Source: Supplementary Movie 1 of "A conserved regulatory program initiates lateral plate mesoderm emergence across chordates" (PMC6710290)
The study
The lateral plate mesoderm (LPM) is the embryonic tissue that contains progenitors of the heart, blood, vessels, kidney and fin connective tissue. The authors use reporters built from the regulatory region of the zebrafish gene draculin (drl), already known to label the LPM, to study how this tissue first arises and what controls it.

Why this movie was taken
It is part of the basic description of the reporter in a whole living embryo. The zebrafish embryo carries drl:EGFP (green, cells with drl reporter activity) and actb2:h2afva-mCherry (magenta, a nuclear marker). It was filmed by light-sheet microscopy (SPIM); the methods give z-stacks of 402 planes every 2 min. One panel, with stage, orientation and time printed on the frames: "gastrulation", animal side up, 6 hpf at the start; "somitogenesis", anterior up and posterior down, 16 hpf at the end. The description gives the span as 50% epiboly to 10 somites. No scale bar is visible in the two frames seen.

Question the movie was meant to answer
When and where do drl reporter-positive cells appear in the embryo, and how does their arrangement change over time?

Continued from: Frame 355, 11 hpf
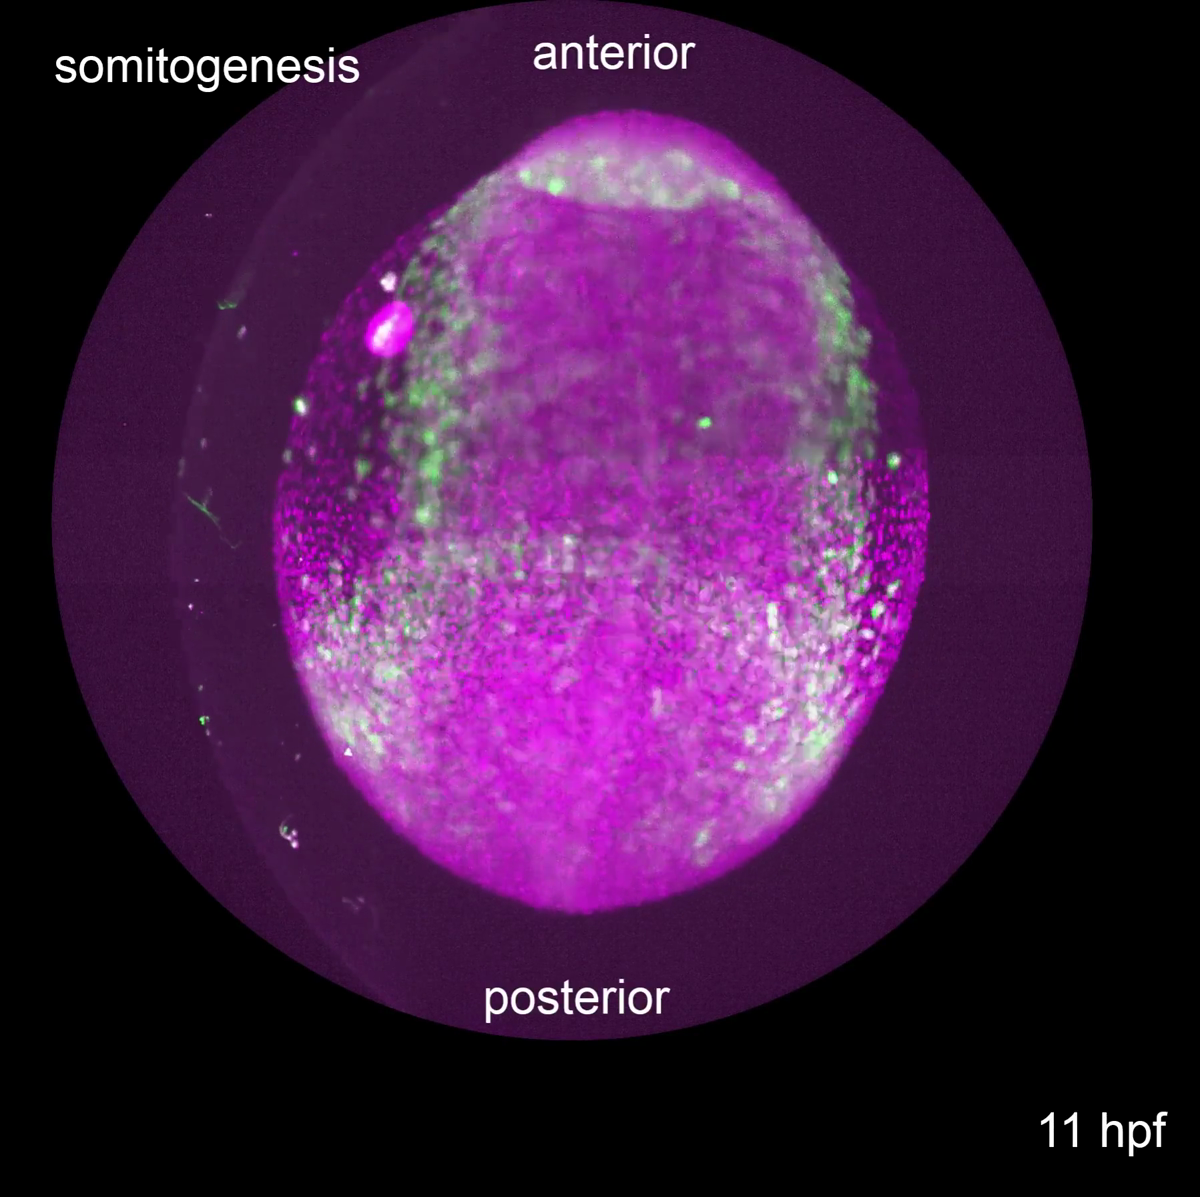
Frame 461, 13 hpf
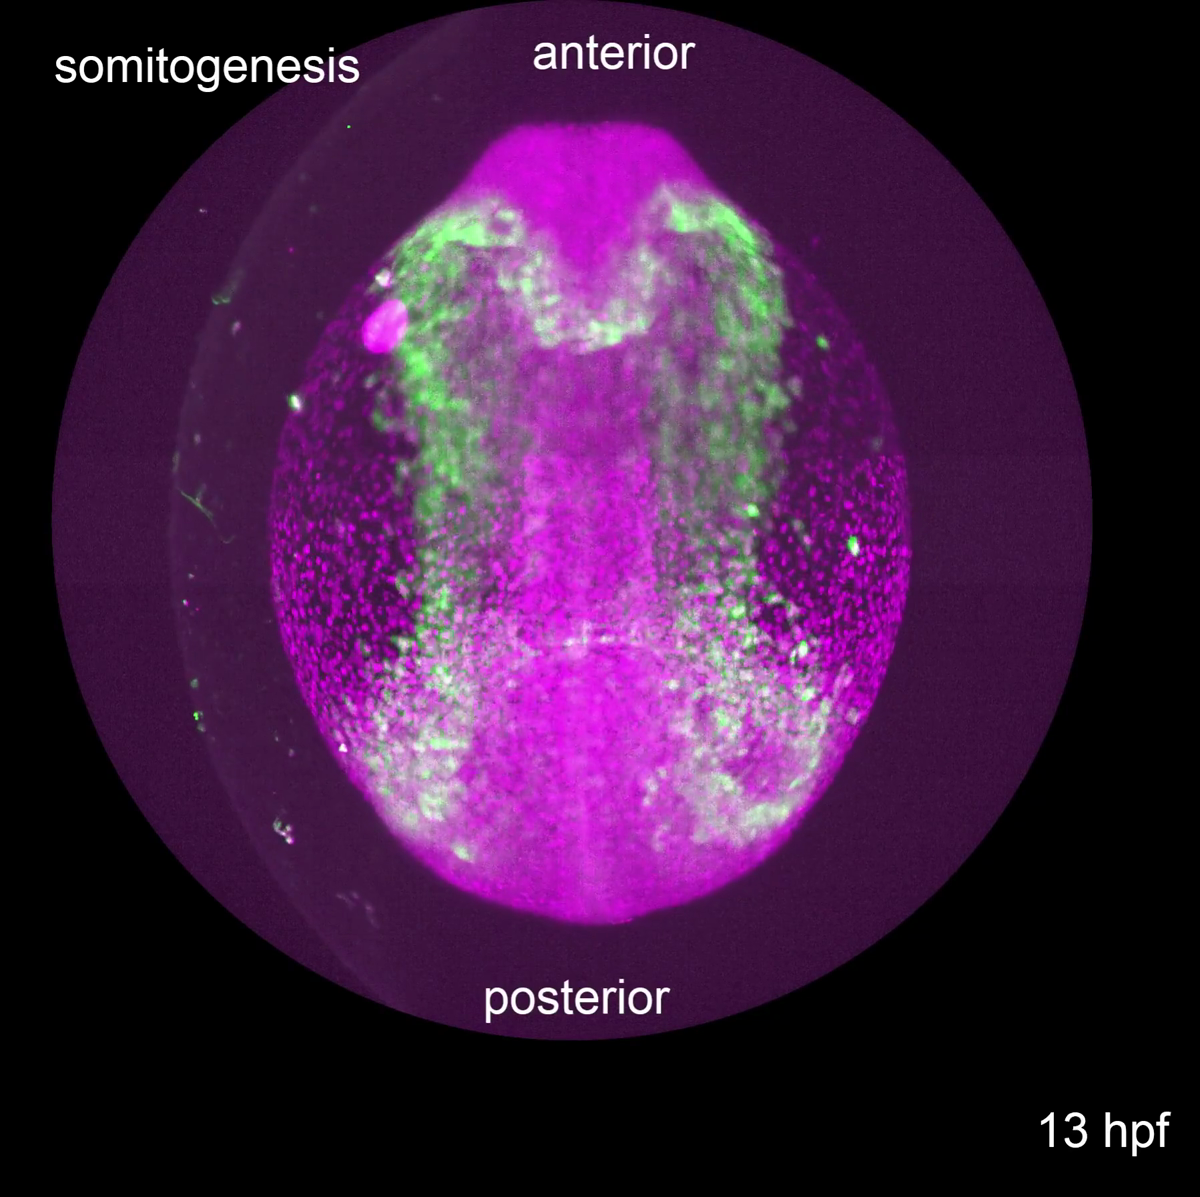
The embryo is converting its loose flanking fields into paired drl-positive bands while the neural tissue and body axis narrow. Beside the head the EGFP-poor midline territory shrinks to less than half its width and its nuclei become denser, consistent with neural plate converging into a keel. EGFP-positive cells move medially with it and leave sparse, mostly EGFP-negative nuclei beside them. The bands now run on both sides from the head to the posterior flanks, supporting lateral plate identity and largely settling my doubt about continuity past the seam.

Anteriorly, the bands brighten and curve inward toward the arms of the probable polster. Coming together and further reporter accumulation could both contribute. From other work, anterior lateral plate includes heart, vessel and myeloid progenitors, which EGFP cannot distinguish here.

The polster bends steadily from a crescent into a U whose base shifts tailward in the view. It has probably passed over the anterior limb and now lies on the yolk side, seen through the head, so this shift means it leads the lengthening head around the yolk. The authors' panoramic companion movie shows the same arch in front of the anterior lateral plate tips. The transverse arch thins to a line and moves only slightly; it is probably the rim where the two posterior bands meet around the tail end on the far face.

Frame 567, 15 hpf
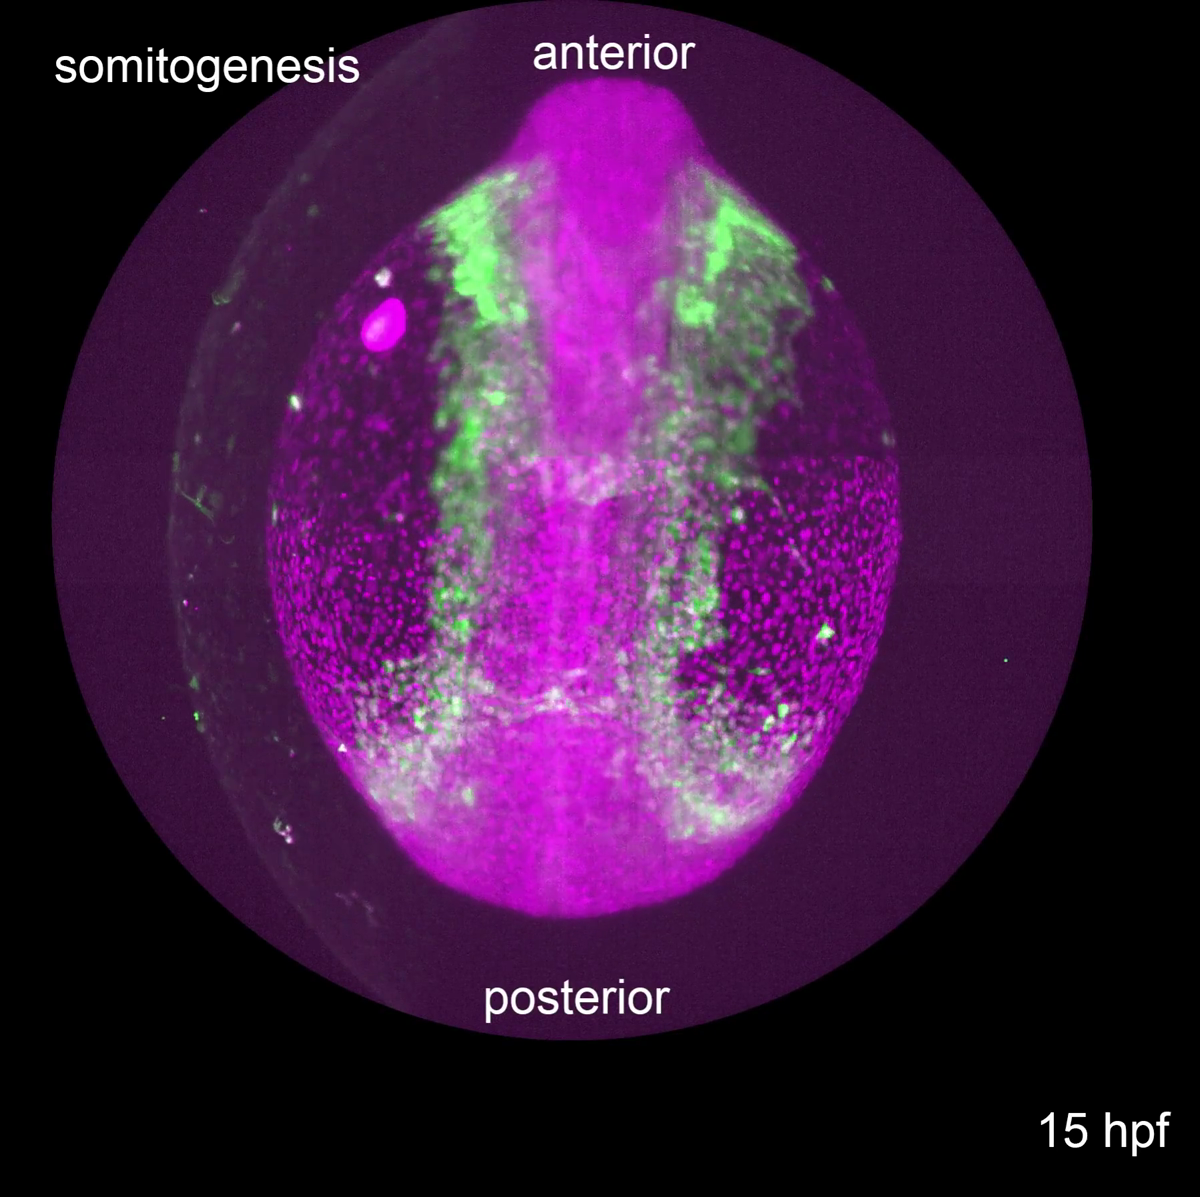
The embryo's lateral plate is compacting into narrower paired bands with different anterior and posterior forms. Where the bands turn over the anterior limb, EGFP-positive cells gather into two intensely bright patches, gradually enough that packing and further reporter accumulation could both contribute. They probably lie at the anterior tips of the lateral plate, partly on the yolk side of the head, where other work maps blood, vessel and heart progenitors. They remain apart, with no cardiac fusion. On one side, dimmer cells fan outward with a ragged fringe, possibly protrusive, migrating cells. In the trunk, the bands gain sharper lateral edges as neural tissue narrows between them, consistent with continued convergence. Posteriorly, they still flare around the nucleus-rich tail region.

The head extends over the anterior limb while the base of the probable polster's U moves steadily tailward in the view and its arms fade. Seen through the embryo on the yolk side, this is forward travel around the yolk as the axis lengthens, not retreat beneath the brain, so it supports the polster identification. The dimming fits the group spreading into a thinner layer, with loss of reporter also possible. The transverse arch settles at a steady level as the polster approaches it, as expected if head and tail ends are closing on each other around the yolk.

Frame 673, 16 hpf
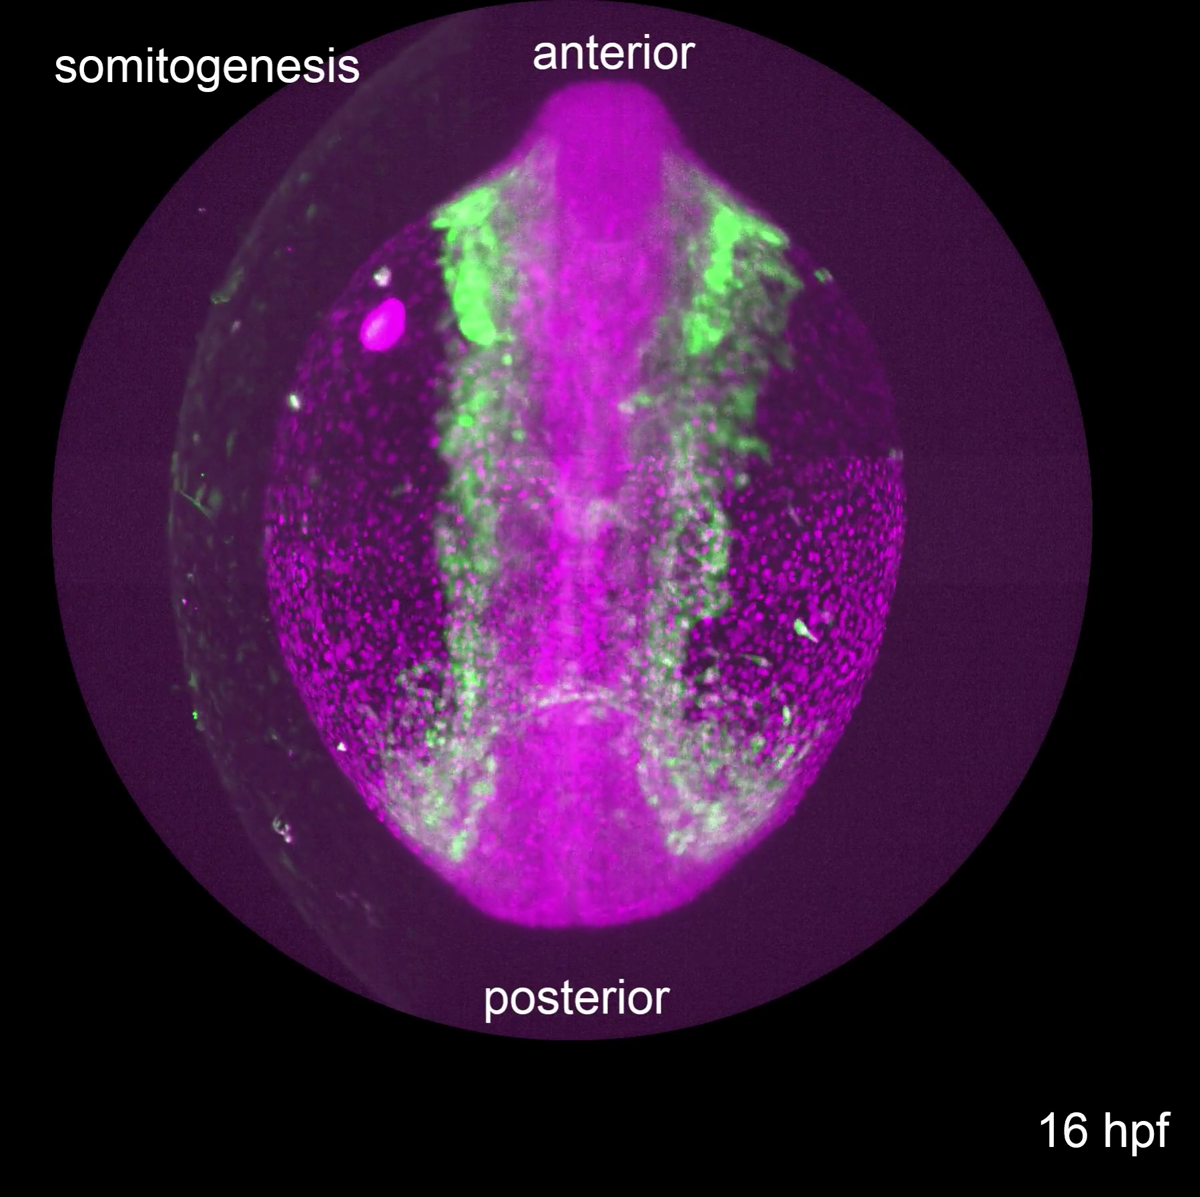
The embryo's paired lateral plate bands become more compact and regionally distinct, rather than meeting at the midline. The bright anterior patches gain smoother edges and lengthen, probably as EGFP-positive cells pack together and add reporter. They remain well apart, so no heart fusion has begun here. Trunk bands and neural keel shift headward while the patches and lateral nuclei do not, which fits patches that have passed to the yolk side as the embryo lengthens and pitches. The ragged fan draws medially, so last note's outward-migration idea is unsupported; convergence fits better, even if individual cells are protrusive.

In the trunk, one band partly divides into medial and lateral strands around a reporter-poor gap, perhaps early regional sorting, though the other band shows no clear match. Posteriorly, the flares narrow and their inner edges brighten along the tail region, where other work places kidney, vessel and blood progenitors. EGFP cannot assign these fates.

The midline remnant of the probable polster barely moves now but fades, consistent with its cells spreading out. The transverse arch thins but holds its position. One isolated EGFP-positive lateral cell elongates and drifts tailward, partly with nearby nuclei; it does not move toward the midline, so directed migration is not shown.

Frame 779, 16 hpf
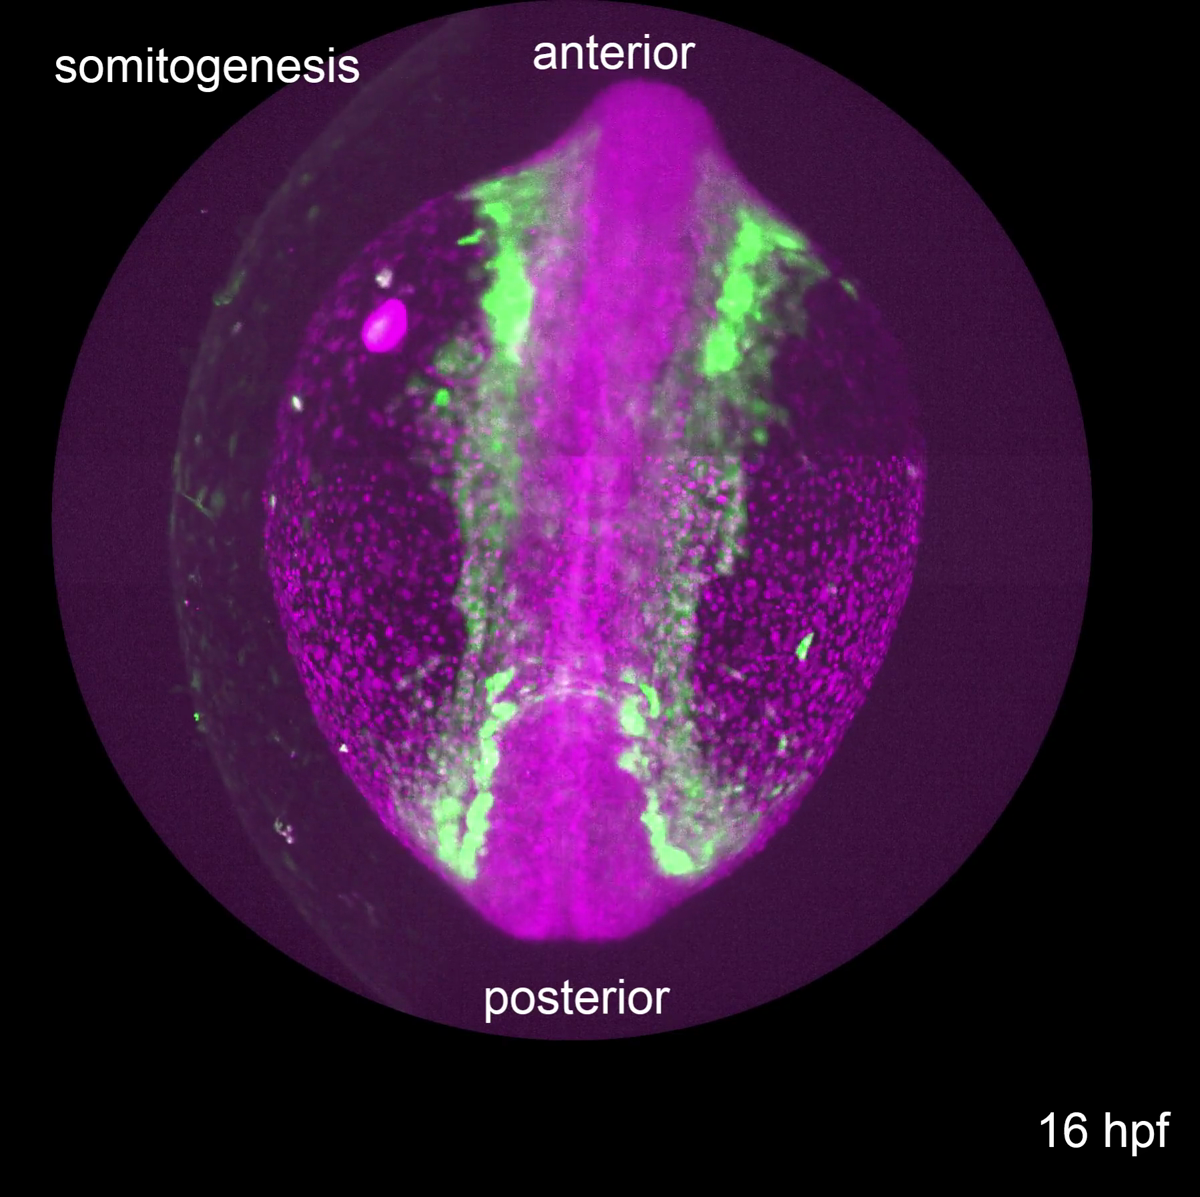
The posterior lateral plate is splitting into regions with very different drl activity. Its medial edges beside the tail turn into intensely EGFP-positive, beaded cords, first brightening in patches along their length and then sharpening, while lateral neighbours stay dim or fade. Cells clearly gather, but so strong a local rise probably also reflects continued reporter accumulation. In other zebrafish work, drl reporter activity refines toward cardiovascular and blood lineages by mid-somitogenesis (PMC4560818), and bilateral posterior stripes here hold blood and vessel progenitors, the likeliest identity. The printed clock stays at 16 hpf although earlier hours each took far fewer frames, so this change probably takes well over an hour.

The anterior patches compact into narrow, bright cords that remain unfused. Late on, one sends out slender lateral extensions, and just beyond its tailward end in the view dimmer cells and one bright cell spread outward. If these cords lie on the yolk side, as seems likely, that direction is forward, so the cells are moving ahead of the anterior lateral plate onto the yolk. The dim ones are probably dispersing polster, the future hatching gland; the bright one could be an early myeloid cell. The authors' panoramic companion movie shows both kinds of cell leaving this place. The head swings sideways, so rolling may exaggerate left-right differences.

The polster remnant is barely distinct; the transverse arch persists as the likely rim around the tail end.

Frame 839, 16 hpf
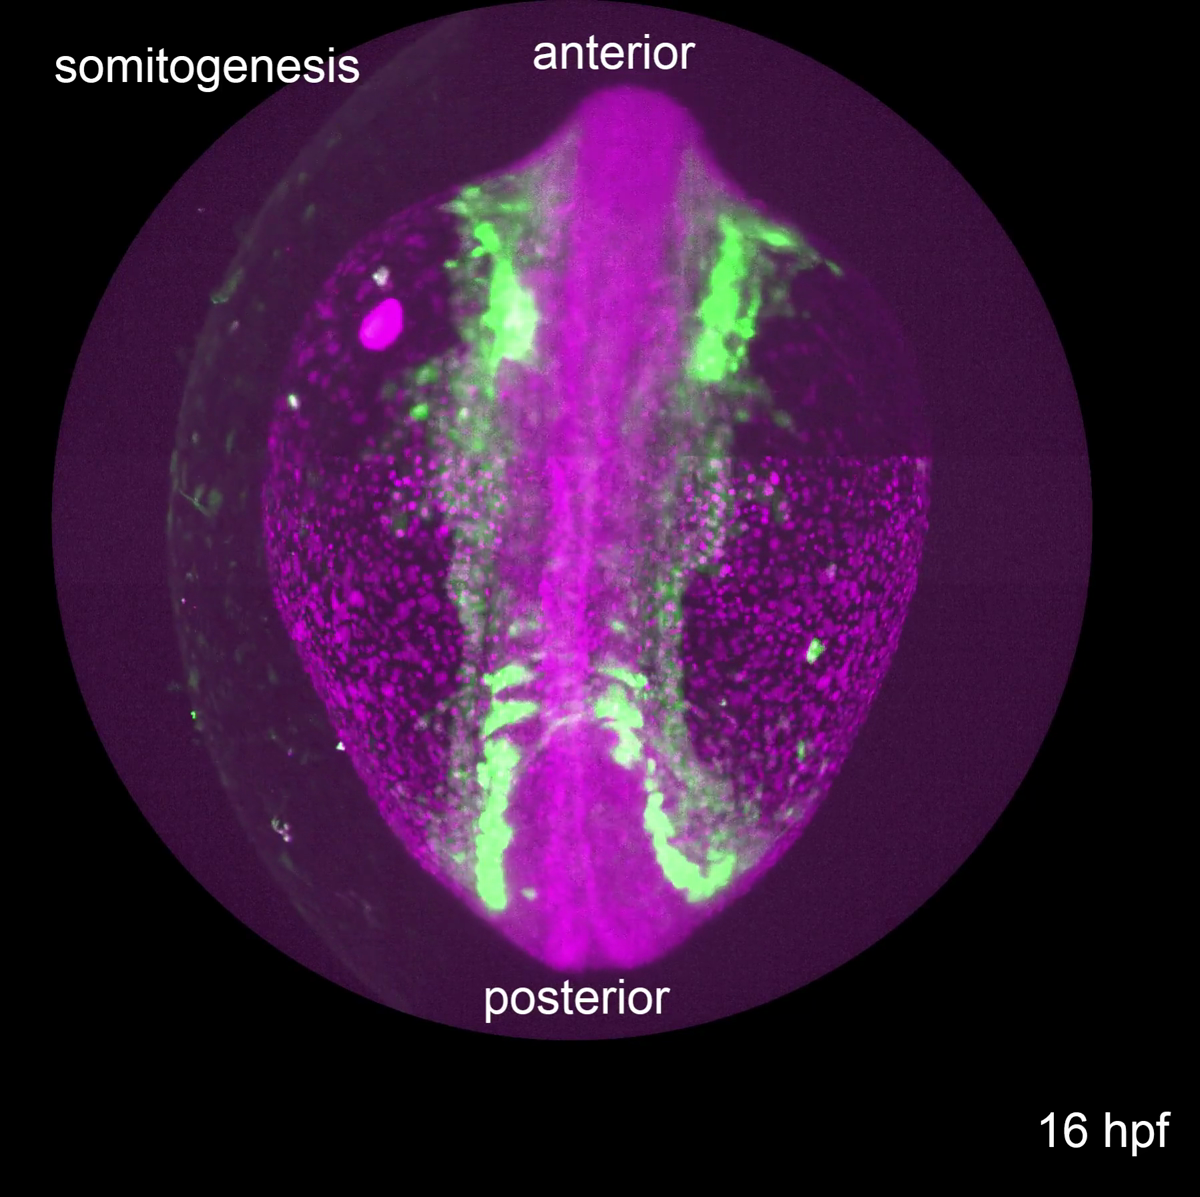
The posterior lateral plate is beginning to send cells toward the midline in a segmented pattern. The anterior ends of the bright cords break into transverse wedges, roughly paired across the body and pointing inward, with fainter pairs farther forward. From other work, angioblasts leave these stripes and converge at the midline from about the 10-somite stage, anterior first, as somites mature and open a space beneath the notochord (PMC8863375). These are therefore probably early vascular cells shaped by somite spacing; reporter onset in segmental tissue could also contribute. None has clearly reached the midline.

As the tail extends, the cords lengthen posteriorly. One cord's doubled tip becomes a single thick strand and the other ends in a lateral hook, probably where each bends over the posterior limb toward the far face. A lone EGFP-positive cell persists medial to the first.

The anterior cords stay bright and unfused. Dim EGFP-positive cells now spread laterally on both sides beyond their tailward ends in the view, which on the yolk side means ahead of them. Appearance on both sides strengthens real dispersal, most likely of the polster-derived layer, with only a few bright cells as candidate myeloid cells. Opposite changes in the trunk shoulders suggest some rolling. The transverse arch, probably the far-side rim around the tail, shortens and shifts slightly tailward.

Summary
The drl reporter comes on at the blastoderm margin, then both cell movement and changing drl activity turn a ring into patterned lateral plate. At 6 hpf EGFP forms a faint marginal ring. By 7–8 hpf, many separate positive cells spread toward the animal side among reporter-negative nuclei, while one compact group, probably prechordal plate, leads along the dorsal side. By 10 hpf the blastopore has nearly closed, dense flanks coexist with dispersed cells, probably partly endoderm, and the compact group reaches the anterior end. From 11 to 13 hpf, the flanks gather into paired bands as the axis lengthens and neural tissue narrows, consistent with convergence and extension. By 15–16 hpf, bright patches form at the anterior ends. While the printed clock still reads 16 hpf, the posterior medial edges become intensely positive cords and neighbouring cells dim, so local reporter accumulation probably adds to packing. Those cords, probably blood and vessel progenitors, then form inward-pointing wedges. The anterior cords remain unfused.

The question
The movie answers this largely for arrangement, less so for onset. Reporter-positive cells form a weak marginal ring at 6 hpf and are unmistakable by 7 hpf, but EGFP maturation means transcription started earlier. Frames at 10 hpf show dense flanks, dispersed cells and an anterior sheet; 11 hpf shows loose paired bands; 13 hpf shows them running from head to posterior. Later frames show anterior and posterior cords with weaker trunk bands. Near and far faces are seen through each other, so the anterior U and the posterior transverse arch are probably the two ends of the pattern wrapping around the yolk, and the embryo also rolls and pitches. The clock stops advancing at 16 hpf for the last 239 frames, although each full hour before took 60, so that phase probably lasts about 4 h. The reporter does not itself prove lateral plate identity, particularly during gastrulation.

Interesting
First, the posterior cords break into roughly paired transverse wedges. Somite maturation, which opens the midline to angioblasts in other work (PMC8863375), may pace them. The pattern is clear, but its cause is moderately certain at best. Track cells with an etv2 or fli1a reporter and a somite marker, then disrupt segmentation.

Second, the anterior sheet can be followed from a dense part of the margin to the animal pole, then over the front of the head. It is probably prechordal plate and polster: it stays cohesive, its counterpart in the authors' companion movie is largely sox17-negative, and drl:EGFP marks the hatching gland (PMC4560818). Early drl reporter activity thus probably extends beyond lateral plate. Confidence is fairly high. Co-stain for ctsl1b, or photoconvert the sheet and follow its descendants.

Third, cells spread laterally beyond the anterior cords late at 16 hpf. Most are probably dispersing polster cells, with a few bright cells that could be early myeloid cells leaving for the yolk; confidence is moderate for the first and low for the second. Track nuclei in three dimensions with ctsl1b and spi1b reporters.

